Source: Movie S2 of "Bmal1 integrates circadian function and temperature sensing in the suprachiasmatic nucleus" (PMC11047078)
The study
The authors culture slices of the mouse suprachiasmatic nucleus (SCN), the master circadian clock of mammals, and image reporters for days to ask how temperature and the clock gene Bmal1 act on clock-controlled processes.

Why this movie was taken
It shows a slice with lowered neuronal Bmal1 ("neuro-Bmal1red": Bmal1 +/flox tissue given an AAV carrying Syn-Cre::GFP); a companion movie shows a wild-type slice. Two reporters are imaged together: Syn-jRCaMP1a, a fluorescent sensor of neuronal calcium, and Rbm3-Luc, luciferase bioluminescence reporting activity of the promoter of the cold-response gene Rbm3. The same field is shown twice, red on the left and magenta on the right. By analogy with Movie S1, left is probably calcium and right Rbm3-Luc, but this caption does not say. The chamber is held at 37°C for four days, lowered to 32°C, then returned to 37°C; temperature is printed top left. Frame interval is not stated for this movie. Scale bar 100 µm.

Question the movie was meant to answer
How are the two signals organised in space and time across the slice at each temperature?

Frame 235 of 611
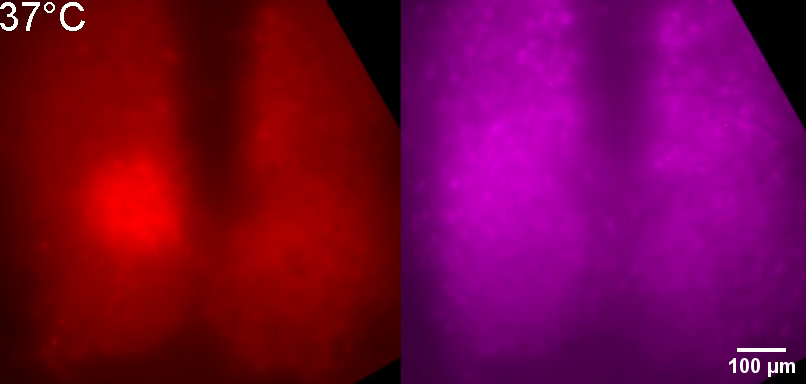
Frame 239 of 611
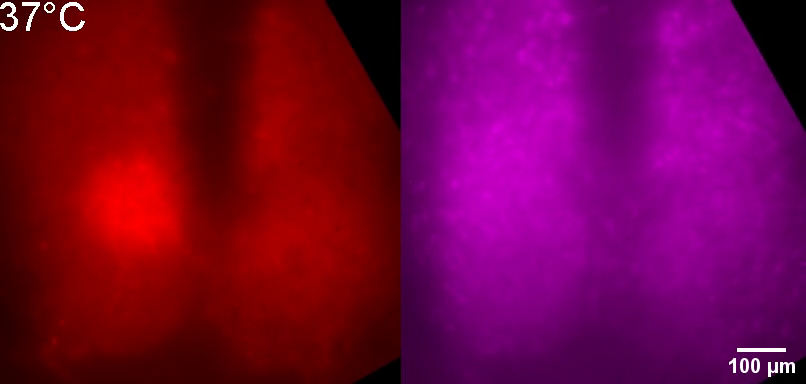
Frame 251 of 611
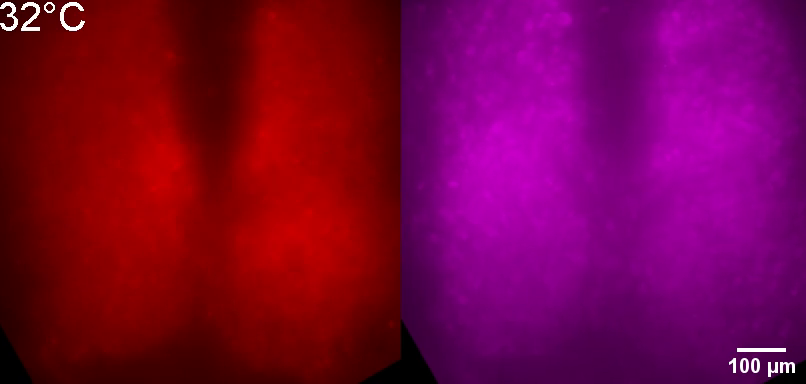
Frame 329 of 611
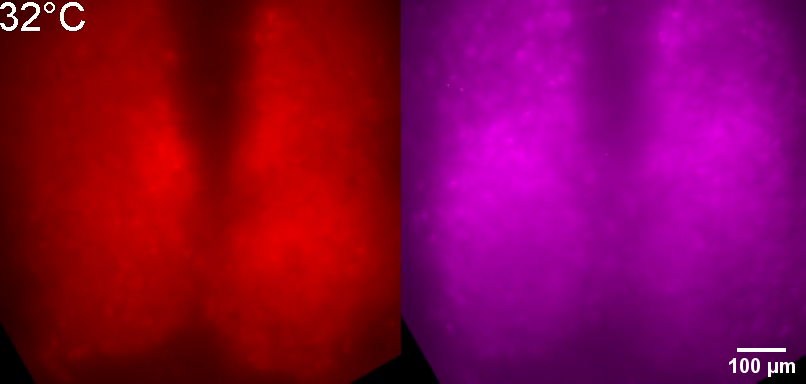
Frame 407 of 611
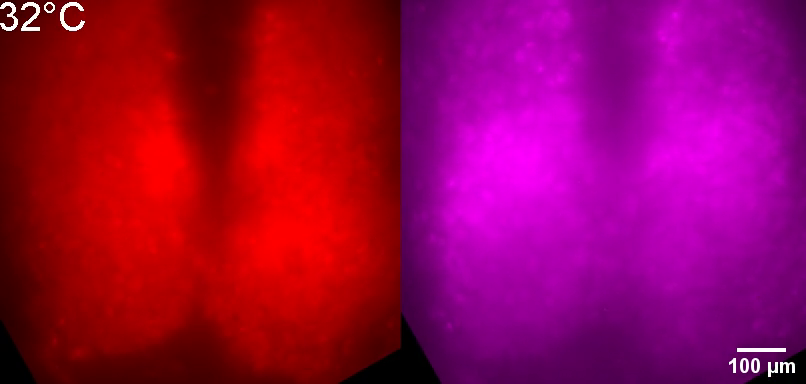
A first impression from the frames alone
Clock phase appears to jump once at cooling, but not at rewarming. Crest times in the notes: calcium crested near frame 229, and about 48-frame spacing predicts crests near 325, 373 and 421. Dorsal calcium instead crests near 300, 351 and 400, and ventral near 315, 362 and 411. Rbm3-Luc, which needs no excitation light, shows a similar offset (355 and 405, about 16-18 frames early). After rewarming, crests near 490-509, 545 and 591 lie close to extrapolations from the cold rhythm. Inference: cooling reset the weakened clock, dorsal neurons more than ventral, while warming did not. An unrecorded gap of several hours at the repositioning would mimic the common shift, but not the dorsal-ventral difference. The offset is an apparent advance, modulo one cycle.

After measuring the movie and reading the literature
No single clock jump at cooling; regions scatter
Cooling did not shift the whole clock-weakened slice together: its regions fell out of step, as the authors already report, and any small shared shift may be missing recording time, since a normal slice shows a similar shift at a join with no labelled temperature change.

The suprachiasmatic slice keeps daily rhythms of neuronal calcium and Rbm3 promoter activity. The first reader saw crests arrive early after cooling to 32°C and on time after rewarming, and inferred that cold reset a Bmal1-weakened clock, dorsal cells most.

Two limits come first. No timestamps exist, so missing time in this movie cannot be proved. And the test for a shared jump failed: of eight region-by-reporter traces, only two advance by 3-10 frames at cooling, and the eight agree on no single shift (R 0.18).

The crest times themselves are right: cold calcium crests in the left nucleus fall at 299, 349, 397 dorsally and 315, 361, 409 ventrally. The jump came from assuming a 48-frame period everywhere, while right calcium ran at about 45-46 frames before cooling. With each region's own period, three calcium regions advance by roughly 2-10 frames, right dorsal Rbm3-Luc hardly moves, and the other four traces sit 12-23 frames off, three of them weak or poorly fitted near half a cycle, where advance and delay are indistinguishable. Rewarming is not clean either: four of eight traces move 3-10 frames.

What does stand out is scatter. Agreement between traces is 0.98 at a mid-baseline split, 0.69 mid-cold, 0.70 at rewarming and 0.42 mid-rewarm, but 0.18 at cooling. The paper already reports this: cooling disperses phases of both reporters in Bmal1-reduced slices and rewarming does not repair it (Figs 5, S7). Some scatter was growing during baseline, and the left calcium image changes at the splice, its bright patch vanishing, so the same cells may not be compared.

The wild-type movie warns against reading small shared shifts as biology. It advances about 6 calcium frames at cooling (314 of 315 usable blocks in range), and about 6 again at a splice labelled 37°C throughout (329 of 329), but little at rewarming (33 of 316). Missing time or handling could do this; Fig. 4A plots a longer blank at cooling than at rewarming for another Bmal1-reduced slice. Against it, wild-type figures show no obvious blank at cooling, one of six no-splice controls also gave about +4 to +5, and a gap alone cannot explain six of eight traces here.

Elsewhere, calcium phase was stable at 28°C in wild-type slices (PMC10700853), and medium exchange alone shifts SCN rhythms (PMC6170461).

Conclusion: a single reset at cooling is not supported. The regional change is most likely the published dispersion (about 80%); a gap or handling effect is a plausible, untested contributor (about 55%).

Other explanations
A. Cold reset, dorsal more than ventral. For: left dorsal and ventral calcium crests coincide in baseline (85/85, 135/133, 183/181) and lie 12-16 frames apart in the cold and 10-16 after rewarming. Against: this is 1 of 2 nuclei; right dorsal-ventral calcium spacing is about 4-10 frames in baseline and 6-14 in the cold; left ventral and right ventral Luc shift as much as left dorsal signals; the left dorsal rhythm was nearly flat before cooling and tissue is not matched. About 10%.

B. Handling shifts the clock in any slice. For: WT 801/803; medium exchange shifts SCN slices (PMC6170461). Not separable from missing time here. About 15-20%.

C. Genuine cold-induced advance in both genotypes. For: WT cooling advance is somewhat larger than at 801/803 in Luc (8.7 against 5.7). Against: calcium advances are equal (6.2, 5.9). About 10%.

D. Noise or baseline drift. For: circular variance already rises during baseline (right calcium 0.20 to 0.44, left 0.07 to 0.19), different periods let regions drift apart, ventral Luc fits are poor in the cold (R2 0.17-0.51), and the mid-rewarm control split also scatters (R 0.42). Probably accounts for part of the scatter.

E. Display saturation: small at frame 240, some calcium after about 384; cannot create the shift.

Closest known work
Nearest: PMC11047078, the source (opened): same preparation, reporters and temperature protocol, same regional dispersion after cooling. Left as new: only a phase comparison across the step, which here gives no consistent shift (2 of 8 traces).
PMC10700853 (opened in passages): wild-type SCN slices cooled to 28, 22 or 15°C; calcium phase stable at 28°C; resetting on rewarming from 15°C. Differs in genotype, depth of cold and direction.
PMC6170461 (opened in passages): medium exchange alone phase-shifts SCN slices, measured by two-sided extrapolation.
PMC13645230 (opened in passages): model in which dorsal and ventral SCN shift oppositely to heat pulses; simulation, heat not cold.
PMC3625727, tried for Buhr et al. 2010: not available, so known only second-hand.

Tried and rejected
Uniform 48-frame extrapolation (creates the two-nuclei jump). Missing time as the whole explanation of Movie S2, my earlier reading (rejected: 6 of 8 traces outside +3 to +10). Block-wise jump map of Movie S2 (few usable blocks). Lateral drift at the splice (0.4 px or less). Matching Movie S2 to Figs 3C or 4A for clock times (different recording). Movie S3 labels change only at 333/335 and 667/669, so 801/803 is not a labelled step.

